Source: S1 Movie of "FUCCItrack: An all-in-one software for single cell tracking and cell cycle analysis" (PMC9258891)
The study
The authors present software that segments and tracks cells carrying a two-colour cell cycle reporter, and use it to measure cell cycle timing, migration and shape in cultured human breast cancer cells.

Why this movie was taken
It is an example of the software's movie export, cropped to the area covered by one tracked cell. The cells are MDA-MB-231 with FUCCI2 (MDA-FUCCI2), untreated as far as stated, on a glass-bottom plate. Nuclear mCherry-hCdt1 (red) reports G1; nuclear mVenus-hGeminin (green) reports S/G2/M. The grey background is probably phase contrast or bright field. The blue line is the trajectory; the blue circle presumably marks the tracked cell. Widefield epifluorescence, 10x objective, one frame every 30 min; the printed clock runs from 0 to 32.5 h. Scale bar 50 µm. Single panel; other cells may enter the crop.

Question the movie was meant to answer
How does a single cell move over time, and how do its nuclear reporter colours change along its path?

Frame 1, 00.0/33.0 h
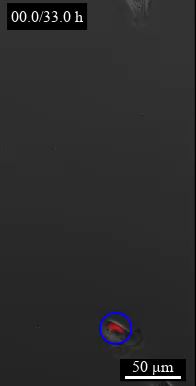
The tracked cell is in G1: its nucleus carries mCherry-hCdt1 and no visible mVenus-hGeminin. The two reporters are fragments of proteins that license DNA replication, and opposing ubiquitin ligases set their levels. From other work, APC/C-Cdh1 destroys the geminin fragment from late mitosis through G1 while the Cdt1 fragment accumulates. At S-phase entry SCF-Skp2 removes the Cdt1 fragment, and APC/C-Cdh1 shuts off so that geminin builds up. The nucleus should therefore pass from mCherry through a brief overlap to mVenus, then lose mVenus around division. One frame cannot say how long ago this cell was born, though the clear mCherry signal argues against the first moments after mitosis, when both reporters are low.

MDA-MB-231 cells are mesenchymal-like and usually migrate singly, using actin-driven protrusion, adhesion to the substrate and rear contraction. This one is small and compact, with a bent nucleus lying toward one edge and a faint, thin protrusion on the other side, so it is probably attached and polarised, but its direction is not yet known. Two other cells reach into the crop: one only at its far edge, the other close by and mostly hidden behind the scale-bar label. The authors' close-up movie of this cell shows that second cell's ruffling front less than 20 µm away, so early contact is possible. The movie will test how its path relates in time to its cell cycle progress.

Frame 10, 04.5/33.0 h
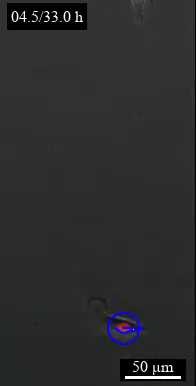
The cell reverses its migration polarity while remaining in G1, possibly because it meets a neighbour. Its body and nucleus first travel about 25 µm toward the original protrusion by 2 h, most of it in the first 1.5 h, which identifies that side as its first front. A neighbour with mCherry-hCdt1 alone, largely hidden by the scale-bar label, lies against that front. The authors' close-up of this cell shows the two lamellae meeting at about 1.5 h, a thin bridge between them until 3.5 h, and the neighbour drawn back by 4 h. The tracked cell's first front stops advancing by about 2 h and narrows to a point by 4.5 h. The opposite end, at first a thin tail, forms a ruffling tip from about 2 h and a clear extension by 4 h. The nucleus drifts back, then follows it by roughly 10 µm in the last half hour, leaving little net displacement.

In other cells, contact locally activates RhoA and inhibits Rac1, so protrusions collapse there and a new front forms on the free side (PMC4761371). The stalled front and later separation fit such contact inhibition of locomotion, but a spontaneous reversal remains possible, and neither GTPase is labelled.

mCherry-hCdt1 persists without visible mVenus-hGeminin, so there is no sign of S-phase entry. Another cell at the far edge shows mVenus for part of this interval, so the reporter is detectable under these conditions.

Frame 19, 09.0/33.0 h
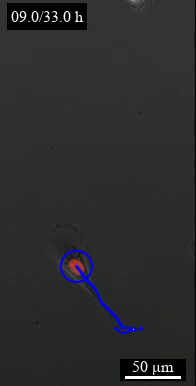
The cell commits to its new polarity and migrates persistently, and the first trace of its exit from G1 appears at the very end. Its nucleus moves about 70 µm along a nearly straight path, averaging roughly 15 µm/h. The first 1.5 h is fastest, at about 23 µm/h; the cell slows around 7–8 h, then partly recovers.

The narrow leading extension widens by 7 h into a fan-shaped lamella, with the nucleus behind it and a thin tail trailing. The stable front probably reflects branched actin growth and new adhesions; actomyosin contraction then pulls the body forward. The slowdown coincides with front spreading and a still-extended tail, so slow rear release could contribute, but adhesion is not labelled.

The nucleus, elongated along the migration axis at 6 h, becomes rounder and broader, probably as the body spreads and lateral compression eases; G1 growth could add to this. mCherry-hCdt1 brightens early in the interval and then levels off, consistent with continued accumulation, although nuclear shape and focus also affect intensity. mVenus-hGeminin stays at baseline until 8 h, then is faintly above it at 8.5–9 h, about a tenth of the mCherry signal. This suggests APC/C-Cdh1 activity is beginning to fall, but S-phase entry itself is not shown.

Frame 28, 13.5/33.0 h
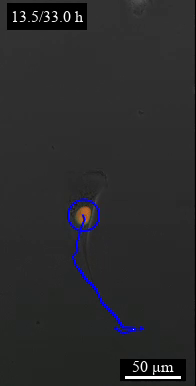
The cell moves into the G1-to-S transition while migrating. mVenus-hGeminin, just detectable at 9 h, rises steadily, reaching about a quarter of the mCherry-hCdt1 signal at 11 h and nearly half by 13.5 h, while mCherry persists. The overlap suggests that APC/C-Cdh1 is shutting off before SCF-Skp2 has cleared the Cdt1 fragment. In other cells, cyclin E/A–CDK2 and Emi1 inactivate APC/C-Cdh1; they are not labelled here. The reporters place the cell near S-phase entry, but do not show DNA synthesis itself.

The nucleus advances about 45 µm, averaging roughly 10 µm/h, slower than before, and its path bends by about 45° just after 9 h. The lamella forms ruffles on both flanks at 10 h, then on alternating sides, so competing protrusions probably steer the cell. A long tail still trails, consistent with slow rear release. The slowest stretch, about 7 µm/h at 10.5–11.5 h, falls after mVenus has begun to rise, but speed recovers as mVenus climbs further, and a similar slowing occurred at 7–8 h before it appeared. This track therefore does not tie slowing to S-phase entry.

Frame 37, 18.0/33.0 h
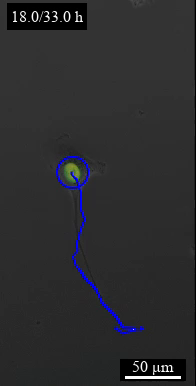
The cell moves through the G1/S transition, probably into S phase. The mCherry-hCdt1 signal wanes as mVenus-hGeminin gains on it, with the two near balance around 16–16.5 h and mVenus dominant by 18 h. This fits SCF-Skp2 now removing the Cdt1 fragment faster than it is made, while inactive APC/C-Cdh1 lets geminin accumulate. Some mCherry remains, so the overlap has lasted about 9 h, not the brief one I predicted at the start; Skp2-driven clearance is probably gradual.

The cell keeps migrating, its nucleus advancing about 40 µm at roughly 9 µm/h, fastest at 14–15 h. Its fan-shaped front spreads and ruffles in several places, then forms a distinct side lobe by 18 h, as the nucleus veers toward the opposite flank. Meanwhile the rear stays anchored: the tail stretches to nearly 100 µm and cuts inside the curved track, suggesting it is under tension. Such a tether could limit speed, though slowing from competing fronts is equally plausible.

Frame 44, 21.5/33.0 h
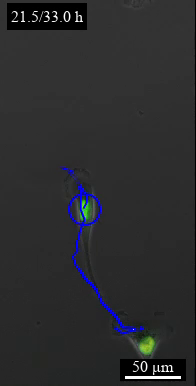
The cell loses ground: its nucleus creeps forward until about 19 h, then falls back roughly 30 µm toward the tail by 20 h, faster than its earlier migration. The original front disappears, while the former side lobe remains as a ruffling front, now connected to the nucleus by a long, narrow body. Adhesions under the old front probably gave way, letting tension in the anchored tail pull the nucleus back. This strengthens the tether idea, though active contraction could also contribute. The nucleus then drifts rearward more slowly and becomes narrow by 21.5 h, probably squeezed by the elongated body.

mCherry-hCdt1 is weak at 21 h and little or none is visible by 21.5 h, while mVenus-hGeminin stays strong, placing the cell in S/G2. The overlap lasted about 12.5 h, longer than my last estimate. These reporters cannot separate S from G2.

A neighbour carrying both reporters migrates in behind a broad lamella. It becomes clear only after the recoil and makes no visible contact, so contact is an unlikely cause.

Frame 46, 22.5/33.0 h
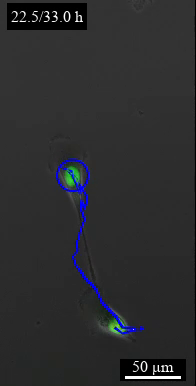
The cell re-establishes a dominant front and recovers nearly all the ground it lost. The ruffling lobe that survived the recoil expands into a broad fan, its edge advancing over 20 µm by 22 h and then slowing. The nucleus follows, covering about 32 µm in 1 h, its fastest forward run so far, and ends just short of its earlier furthest point. Protrusion leading and the body catching up suggests new adhesions under the lamella now hold well enough for contraction to pull the cell forward.

The tail straightens and thins but stays attached, so the cell can move fast while tethered; this weakens my idea that the tether alone limits speed. The nucleus becomes broader and rounder as it nears the lamella, supporting compression within the narrow body.

mVenus-hGeminin remains strong without clear mCherry, so S/G2 continues. The neighbour migrates toward the tail's end, its lamella coming close enough that contact cannot be excluded, though its approach alone does not explain the run.

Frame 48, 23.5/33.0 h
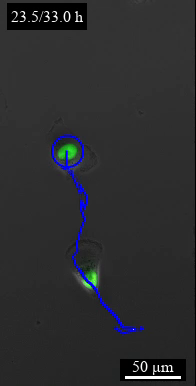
The cell finally lets go of its rear. The tail, about 95 µm long at 22.5 h, detaches and shortens to roughly 55 µm by 23 h, then is gone by 23.5 h. The nucleus advances about 9 µm during the first half hour and 13 µm during the second, passing its earlier furthest point. Stored tension and actomyosin contraction probably drive the retraction, but the cell ran faster while still tethered, so release alone does not set its speed.

With the tail absorbed, the body becomes compact, the old front narrows and a new lobe spreads from the rear flank, probably restarting competition between fronts. The nucleus turns its long axis across the path, as expected once axial stretch eases. Strong mVenus-hGeminin and no mitotic rounding mean S/G2 continues.

The neighbour's lamella lay near the tail's end before detachment, so contact may have triggered release. It then advances nearly 50 µm over the vacated ground, without visible recoil.

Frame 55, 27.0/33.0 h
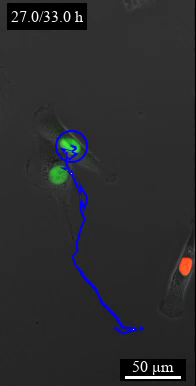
The tracked cell loses lasting polarity and wanders in place. A lobe spreads on one flank at 23.5 h, the opposite flank at 24 h and the far side by 24.5 h. Its nucleus shifts about 10 µm at a time but nets only about 5 µm in 3.5 h. This supports the competing-fronts idea: without a tail to mark the rear, no front probably dominates. By 26.5–27 h the cell stretches between two opposed ends, with its nucleus aligned.

The neighbour keeps one broad front and covers nearly 100 µm, fastest at about 40 µm/h around 24–25 h. It slows below 20 µm/h as the cells meet, grows a thin tail and flattens. Contact inhibition could contribute, but neither cell visibly retreats. The tracked cell's stall began before contact, though contact may have helped set its new axis, across the approach. The neighbour loses its last visible mCherry-hCdt1 by about 24 h, so it too is now in S/G2.

The tracked cell keeps mVenus-hGeminin, now about 18 h after its onset, in one unrounded nucleus, so it remains in S/G2. A third cell enters with bright mCherry and a weak mVenus signal, so it is probably already near G1/S; its mCherry shows that the tracked cell's lack of it is not a loss of detection.

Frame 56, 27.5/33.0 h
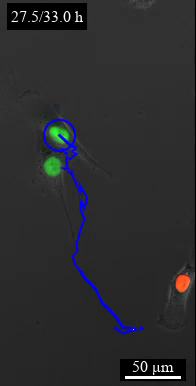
The tracked cell breaks its stalemate and regains a single front and rear. One of its two opposed ends keeps spreading into a thin, faint lamella, while the other narrows into a tail whose tip stays where it was, presumably still anchored. The nucleus moves about 14 µm toward the new front in half an hour, more than its net displacement over the previous 3.5 h. This probably reflects protrusion winning at one end and actomyosin contraction taking over at the other. It also fits the idea that a defined tail stabilises polarity.

The neighbour's nucleus advances about 9 µm in a similar direction, so the two nuclei stay roughly 28 µm apart. Contact may have prompted the tracked cell to leave, but the neighbour follows rather than turning away, so mutual contact inhibition is not evident.

Both cells keep mVenus-hGeminin in unrounded nuclei, hence S/G2. The distant third cell, with mCherry-hCdt1 dominant and mVenus weak, migrates at a similar pace near G1/S, so running is not restricted to one phase.

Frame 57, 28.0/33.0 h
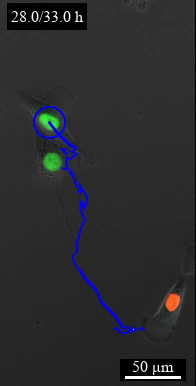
The tracked cell keeps its new polarity and now moves its rear as well. Its nucleus advances another 14 µm or so along the same line, matching the previous half hour. The visible tail end, fixed before, moves forward about 20 µm as a blunt tip, so its anchorage has probably slipped or only a very fine fibre still holds it, with actomyosin contraction drawing the rear in. Running at the same pace before and during this retraction again argues that rear attachment alone does not set speed. The front is less unified: a pointed extension leads while a ruffled lobe spreads on one flank, so competition may resume. The pointed tip meets the thin edge of a very flat cell, its nucleus out of view, that has been spreading in from the side.

The neighbour's nucleus moves only about 4 µm with its thin tail still extended, and the nuclei separate to roughly 35 µm. The distant third cell advances about 19 µm behind a broad lamella, outpacing both S/G2 cells. What is probably another cell appears at its narrowed rear; contact there might promote its run.

mVenus-hGeminin persists in the tracked cell's unrounded nucleus, so S/G2 continues.

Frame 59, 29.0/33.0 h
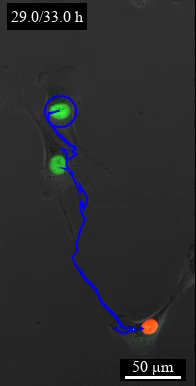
The tracked cell steers by swapping fronts rather than extending straight ahead. The ruffled flank lobe grows into its dominant, broad lamella, and the pointed extension, whose tip had met the flat cell, is withdrawn by 29 h. Contact there may have favoured the swap, though competition between fronts alone could produce it. The nucleus turns with the new front, moving about 7 µm in the first half hour and 10 µm, at a sharp angle, in the second. Its thin tail is visible again out to near its earlier anchorage, so a fine, attached fibre probably remained when the thicker part drew in; a re-extension is less likely.

The neighbour now stretches a long process past the tracked cell, toward the flat cell's faint sheet. In the authors' close-up, a thin thread still joins this process to the tracked cell. The neighbour's nucleus slips back about 5 µm, and the nuclei separate to roughly 48 µm, consistent with late contact repulsion.

The third cell advances about 15 µm per half hour, its rear drawn into a strand reaching the cell behind, while its front splits in two.

The tracked cell and neighbour keep mVenus-hGeminin alone (S/G2); the third cell keeps both reporters, mCherry-hCdt1 dominant.

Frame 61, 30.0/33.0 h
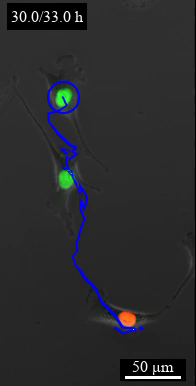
The neighbour reverses its migration, while the tracked cell keeps going the other way. The neighbour's nucleus backs off about 7 µm, then 9 µm, and the two nuclei separate from roughly 48 to 74 µm. Its long process past the tracked cell thins and shortens, and the flat cell's faint sheet beyond it is no longer visible. A side lobe forms by 29.5 h and narrows, then its former thin tail broadens into a ruffled sheet by 30 h. This late front-rear swap supports contact inhibition of locomotion more strongly than the frames since the two cells met; spontaneous repolarisation remains possible, and the neighbour may be responding to the flat cell as much as to the tracked one.

The tracked cell's nucleus moves about 8–9 µm per half hour and realigns with its path, while its nearly fixed tail tip supports continued attachment. The third cell drops one of its two fronts and advances along the other, and its strand to the cell behind now appears parted.

mVenus-hGeminin persists about 21 h after onset without rounding, so the tracked cell remains in S/G2.

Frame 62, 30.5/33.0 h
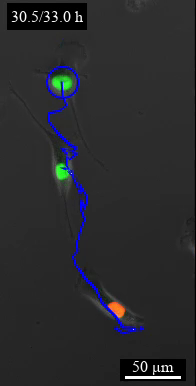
The neighbour abandons the reversal it had begun, which weakens my case for contact inhibition: its response to contact was at most brief. The ruffled sheet over its former tail collapses to a thin strand, its side lobe disappears, and its nucleus moves about 8 µm back toward the tracked cell, while its long process toward that side persists. The new front probably lacked adhesions firm enough to hold it.

The tracked cell still outruns it, its nucleus advancing about 14 µm behind a faint lamella that moves a similar distance, so the nuclei now lie roughly 80 µm apart. Its tail tip stays fixed while the tail lengthens, again showing that attachment need not slow it. The nucleus turns broadside to its path, probably because lateral spreading near the lamella outweighs axial stretch. mVenus-hGeminin persists without rounding, hence S/G2.

The third cell, its mVenus slowly rising beside strong mCherry-hCdt1, advances about 13 µm and aligns with its new path. Its rear strand and the facing process of the cell behind have both retracted, confirming their separation.

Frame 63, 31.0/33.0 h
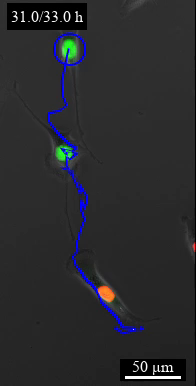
The tracked cell makes its fastest forward run so far: its nucleus covers about 29 µm in half an hour, almost to where its lamella's edge lay. Protrusion came first and the body caught up, so actomyosin contraction probably pulled against adhesions laid under that lamella. The lateral processes disappear and the nucleus swings from broadside to lengthwise, consistent with a body narrowed by axial stretch. The tail lengthens to over 100 µm while its tip slides about 8 µm, so rear adhesion is slipping rather than releasing. mVenus-hGeminin persists without rounding, hence S/G2.

The neighbour follows by about 17 µm but spreads thin sheets on several sides around its nucleus, so no single front dominates beyond its long process. The nuclei separate to roughly 93 µm.

The third cell advances about 17 µm behind a broad lamella, trailing a thin tail. Its nucleus carries both reporters, unlike the mCherry-only nucleus now at the edge, and mVenus has reached nearly two-fifths of its mCherry signal. That is the balance the tracked cell showed at about 13 h, so this cell is passing through G1/S.

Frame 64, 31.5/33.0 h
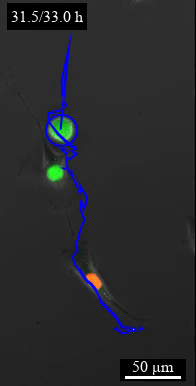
The tracked cell enters mitosis, ending its S/G2 phase about 22.5 h after mVenus-hGeminin onset. Its body becomes a sphere about 21 µm across, and mVenus, until now concentrated in the nucleus, is somewhat fainter and fills the whole cell. This indicates nuclear envelope breakdown: the fainter signal is probably mostly dilution, since APC/C should not yet have destroyed geminin. In other cells, CDK1 dismantles focal adhesions (PMC9106588) and Ect2–RhoA stiffens the actomyosin cortex to round the cell (PMC3763371).

Rounding also throws the cell back about 70 µm toward its rear, undoing its recent run. Both the front and the tail of over 100 µm disappear, and the sphere settles between their former ends. The front probably lost adhesion while the tail still held, so stored tension pulled the body back. The lateral withdrawal at 31 h may have been the start of this detachment, rather than axial stretch alone.

The neighbour's nucleus shifts about 20 µm away, possibly displaced by the returning cell. Its mVenus stays nuclear and its body spread, so it remains in S/G2. The third cell advances about 16 µm.

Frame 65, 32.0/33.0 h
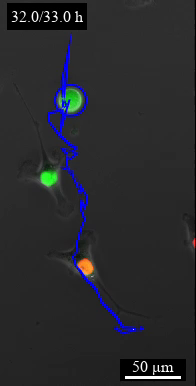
The tracked cell stays in mitosis and has not yet divided. It remains one sphere about 21 µm across, with mVenus-hGeminin still filling it at similar brightness. It is therefore probably between prometaphase and metaphase: no cleavage furrow is visible, and APC/C has not visibly destroyed the geminin. The spindle checkpoint, which restrains APC/C-Cdc20 until chromosomes attach, could account for the wait, but chromosomes are not labelled.

The rounded cell moves about 27 µm back toward its former front, without a lamella. It is thus weakly attached, and probably pulled by remaining retraction fibres or carried passively. This shift weakens my idea that a firmly anchored tail alone set its position. A faint small body where it last sat may be a fragment left behind.

The neighbour's nucleus moves only about 7 µm away as the cell spreads lobes on several sides, so it has no single front. The third cell, still carrying both reporters, advances about 15 µm and splits its front in two.

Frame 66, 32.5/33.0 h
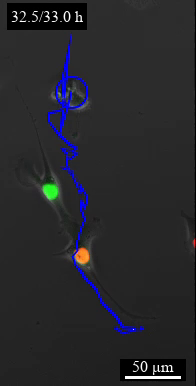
The tracked cell most likely leaves mitosis and divides. Its mVenus-hGeminin, which filled the sphere at 32 h, is now nearly gone and no mCherry-hCdt1 is visible, as expected just after mitosis: APC/C has destroyed the geminin fragment, while the Cdt1 fragment has yet to accumulate. In two other divisions filmed in this cell line by the authors, mVenus falls as sharply within one 30-min interval, leaving two dim daughters. Here the sphere is replaced by a wider, flatter mass about 35 µm across, with ruffled edges on opposite sides and thin bright lines inside, probably boundaries between daughters re-spreading. Faint mVenus lingers in two or three lobes, so the contents have not simply leaked away. Two clean daughters are not resolved, however; an abnormal division or cell death cannot be excluded. If this is division, the geminin-positive period lasted about 23 h, with rounded mitosis taking roughly 0.5–1.5 h.

The neighbour, still in S/G2, chooses one of its lobes: its nucleus moves about 12 µm toward the third cell, and that lobe reaches the third cell's front. The third cell, still carrying both reporters, slows to about 10 µm while one of its two fronts thins to a spike. Contact may be restraining it, but neither cell recoils.

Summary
Opposing ubiquitin ligases time this cell's reporters, while protrusion, adhesion and contraction probably move it. The cell began in G1 with mCherry-hCdt1 alone. It reversed early (0–4.5 h), after its first front met a neighbour, then migrated persistently at roughly 15 µm/h, trailing an attached tail. mVenus-hGeminin rose from about 8.5–9 h, suggesting APC/C-Cdh1 shut-off near S-phase entry. mCherry faded to little or none by 21.5–22 h, leaving S/G2 with mVenus alone.

The nucleus recoiled about 30 µm by 20 h, ran forward again at 22–22.5 h, and the tail disappeared by 23.5 h. The cell then wandered with competing fronts until 27 h, repolarised beside a neighbour, and ran to its furthest point at 31 h. By 31.5 h it had rounded, mVenus had filled the cell, and it had recoiled about 70 µm. By 32.5 h both reporters were nearly absent from a flattened, lobed mass, most likely newly divided daughters, though two cells were not resolved and abnormal division or death remains possible.

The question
The movie answers it clearly for reporter order and partly for how movement relates to cycle phase. The nucleus went from mCherry alone (0 h), through overlap (18 h), to mVenus alone (27.5 and 30.5 h), then nearly no signal (32.5 h). Its path was intermittent: reversal, directed runs, recoils and a stall, with roughly 215 µm net displacement. Fast and slow periods occurred both before and after mVenus appeared, so phase alone does not explain speed. This agrees with FUCCI-MDA-MB-231 cells moving randomly in 2D, whose speed did not differ between G1 and S/G2 (PMC5997297). Contacts with other cells are a competing influence. Mitotic rounding coincided with a large recoil. G1 length is unknown because birth was not seen, and one cell cannot establish a general relationship.

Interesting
1. The reporters overlapped for about 12–13 h, and faint mCherry lasts to about 25 h in the authors' high-contrast view. Another FUCCI-MDA-MB-231 line showed about 2 h (PMC5997297), but a second cell filmed by these authors keeps some mCherry until mitosis, about 21 h after mVenus onset. Slow Skp2-driven clearance of the Cdt1 fragment, or slow mCherry loss, could make mCherry a poor marker of G1 exit here. I am confident of the overlap, not its cause. EdU pulses, PCNA imaging and Skp2 depletion could test it.

2. The tail may store tension and help define the rear. The cell recoiled while tethered and lost polarity after tail loss, but also ran quickly with the tail attached. My confidence is moderate for tension and low for polarity. Laser-cutting tails, with traction-force and paxillin imaging, could test both.

3. Two later cells retraced the tracked cell's early path: the neighbour stayed within about 15 µm of it from 22 to 27 h, and the third cell within about 7 µm from 29 to 32.5 h. In other systems, MDCK cells deposit fibronectin and laminin footprints that guide movement (PMC8257581), and fibroblasts leave membrane tracks that steer cancer cells (PMC10431708). Similar deposits could guide followers here; chance or shared entry points remain possible. My confidence is low to moderate. Comparing many crossings with randomised paths, then staining fibronectin or removing trails, could test it.

